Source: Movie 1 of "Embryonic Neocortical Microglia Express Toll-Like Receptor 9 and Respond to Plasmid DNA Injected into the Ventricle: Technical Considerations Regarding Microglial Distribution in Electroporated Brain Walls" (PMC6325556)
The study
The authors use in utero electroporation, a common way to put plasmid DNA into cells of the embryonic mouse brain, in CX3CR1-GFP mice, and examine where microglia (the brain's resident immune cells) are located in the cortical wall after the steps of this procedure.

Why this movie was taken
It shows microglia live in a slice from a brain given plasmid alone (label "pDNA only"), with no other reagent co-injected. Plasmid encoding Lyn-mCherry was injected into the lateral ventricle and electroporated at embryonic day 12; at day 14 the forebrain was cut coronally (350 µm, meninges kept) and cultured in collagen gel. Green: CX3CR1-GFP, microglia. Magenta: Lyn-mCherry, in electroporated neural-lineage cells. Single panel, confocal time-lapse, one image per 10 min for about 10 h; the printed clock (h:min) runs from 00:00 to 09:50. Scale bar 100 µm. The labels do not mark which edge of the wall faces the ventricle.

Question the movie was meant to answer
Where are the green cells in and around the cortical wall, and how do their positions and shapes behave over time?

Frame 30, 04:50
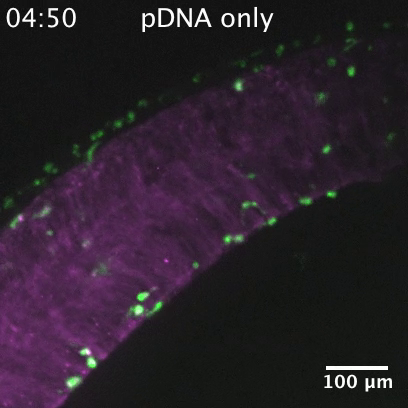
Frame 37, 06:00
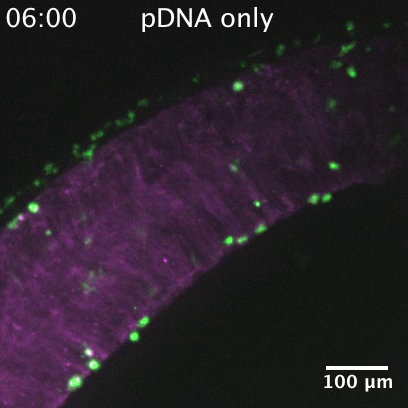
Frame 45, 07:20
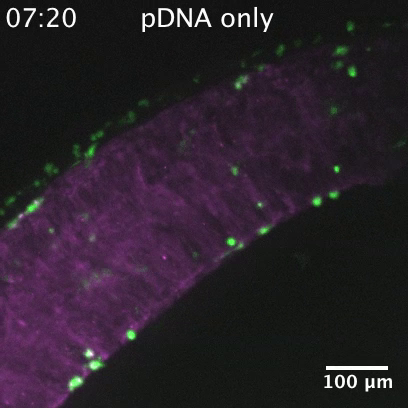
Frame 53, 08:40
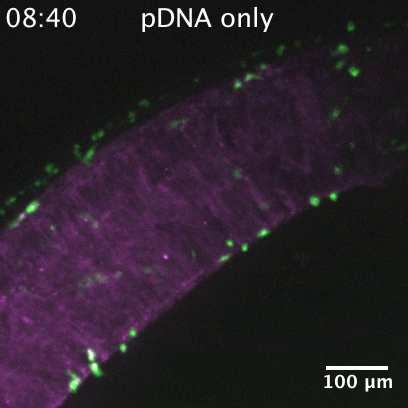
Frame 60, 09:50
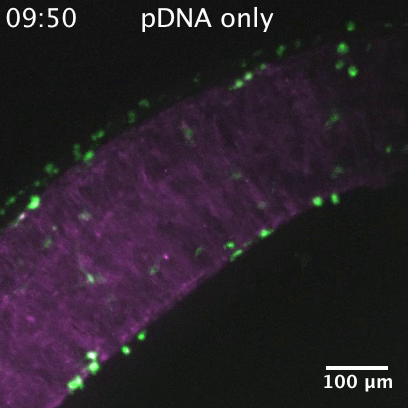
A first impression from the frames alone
Three distant microglia round up and apparently divide within about one hour, after seven hours without a clear division. Seen: all three are spherical or nearly so by about 06:00. The sub-meningeal one becomes two bodies from about 07:10-07:30, and the two ventricular ones at about 07:50-08:00. They lie hundreds of micrometres apart. Inference: this could be chance, or the culture, slicing or earlier plasmid exposure could have brought microglia into the cell cycle together. The near-simultaneous rounding makes a shared trigger worth testing, but n is three and chromosomes are unlabelled.

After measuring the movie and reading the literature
Three microglia apparently divide within about an hour
In a ten-hour film of one embryonic mouse brain slice, three widely spaced immune cells became round at about the same time and seem to have split in two within 20-70 minutes of one another, but a fourth cell rounded without splitting and the only division-like event seen in the second film came hours earlier, so nothing shows that they were synchronised.

What cannot be tested comes first: synchrony and its cause need many slices, an untreated slice and a nuclear label, and none is available. Two movies exist, one slice each.

Embryonic microglia multiply while they spread through the brain, so dividing cells in an E14 slice are expected. The question is whether three divisions close in time mean more than that.

The events are in the pixels. Ventricular cell A is a sphere from 06:00 to 07:40, a figure-of-eight at 07:50-08:00 and two persistent bodies by 08:30; thresholded green light goes from about 11,500 to about 5,500 + 5,900. The signal is saturated and the wider-box total rises, so this is approximate. Ventricular cell B does the same at 07:40-08:00 beside a separately visible neighbour, with unequal halves, one of which is later lost. Sub-meningeal cell C becomes two bodies by 07:30 without doubling its light, but less cleanly. They lie 218-436 µm apart. Division is inferred: strongly for A and B, moderately for C.

A fourth cell, D, missed by the first reader, becomes an equally large sphere in the same half hour and then stretches out as one object. So 3 of 4 rounded cells split. Many cells were also round for hours early on without splitting, so rounding does not identify mitosis. The rise in big round cells at frame 37 is abrupt and counts for a shared event, but without the four cells the round fraction moves only from 0.18 to 0.30, within its range at other times. No drift or focus jump explains it.

The second movie, whose slice also received a TLR9 antagonist, holds one division-like event: a cell rounds at 03:10 and is two-lobed at 04:10 with its light conserved; by 04:50 less than half remains, and that half looks hollow. This is three to four hours off the main cluster. It argues against a clock set by slicing, but it is one event, possibly followed by death, and the treatment differs.

Three random events fall within 40-70 min with probability 0.013-0.039; if five or six occurred and some were missed, any three within 50 min has 0.16-0.28. The automatic search missed two events I could see, and the cluster was chosen after viewing.

The source paper's searched passages and Figures 1 and 5 do not report division, and pallial counts do not change with plasmid. The nearest opened paper, PMC12759073, shows strong microglial proliferation at this stage. Ordinary mitoses clustered by chance are the best account, about 75%.

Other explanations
1) A shared trigger (slicing/culture, or plasmid via TLR9) aligning divisions (about 8-10%). For: four of four named cells round at frames 36-39. Against: only 3 of those 4 divide; Movie 2, sliced and cultured alike, has its one event at 04:10. Movie 2 also had the TLR9 antagonist, so it speaks to slicing rather than plasmid, and it is one event.
2) A brief disturbance that rounds cells, with divisions incidental (about 10%). For: D; many cells round for hours without dividing in frames 1-20. Against: no drift or focus step, small change in other cells.
3) Cells separating or entering the plane (about 5% for all three; 20-25% for C alone). For: Movie 2 frames 36-40 show two cells meeting as a false doublet; C's sequence is not clean. Against for A: isolated, near halving. Against for B: neighbour tracked separately.
4) Death or fragmentation. For: a nearby round cell shrinks to a speck at frames 33-36; one daughter of B disappears; the remaining half in Movie 2 looks hollow and fades. Against: both bodies of A and of C persist to near the end, and C's extend processes.

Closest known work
Nearest, opened in passages: PMC12759073. Same reporter and stage; strong microglial proliferation at E12.5-E14.5, and its Figure 1 legend describes tracking single dividing microglia. Its "waves" last days; no plasmid, no minute-scale timing. What is left as new is only three apparent divisions within 20-70 min in one plasmid-treated slice, an anecdote. PMC8732885 (opened): the same group's review; colonisation by migration and proliferation. PMC3398896 (opened): NMDA injury did not raise EdU+ microglia in hippocampal slices. PMC4456401 (abstract only): CpG-B ODN promotes macrophage proliferation via TLR9/MyD88. PMC8341987 (abstract only): dividing adult microglia after depletion, in vivo. PMC6325556 (source): positions only.

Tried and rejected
Drift, focus step or repeated frames as the cause of simultaneous rounding: rejected. Second bodies entering the plane: unlikely for A and B, not excluded for C. Whole-population rounding at frame 37: not supported once the four cells are removed. Rounding as a sufficient sign of mitosis: rejected by D and by the long-lasting round cells early on. Automatic split search: flagged A and B (B mixed with its neighbour) but missed C and the Movie 2 event, so its silence is weak evidence; its hits at frame 17 (main) and frame 20 (Movie 2) were not individually checked. First measuring box for C cut the cell off and was replaced (a check by).

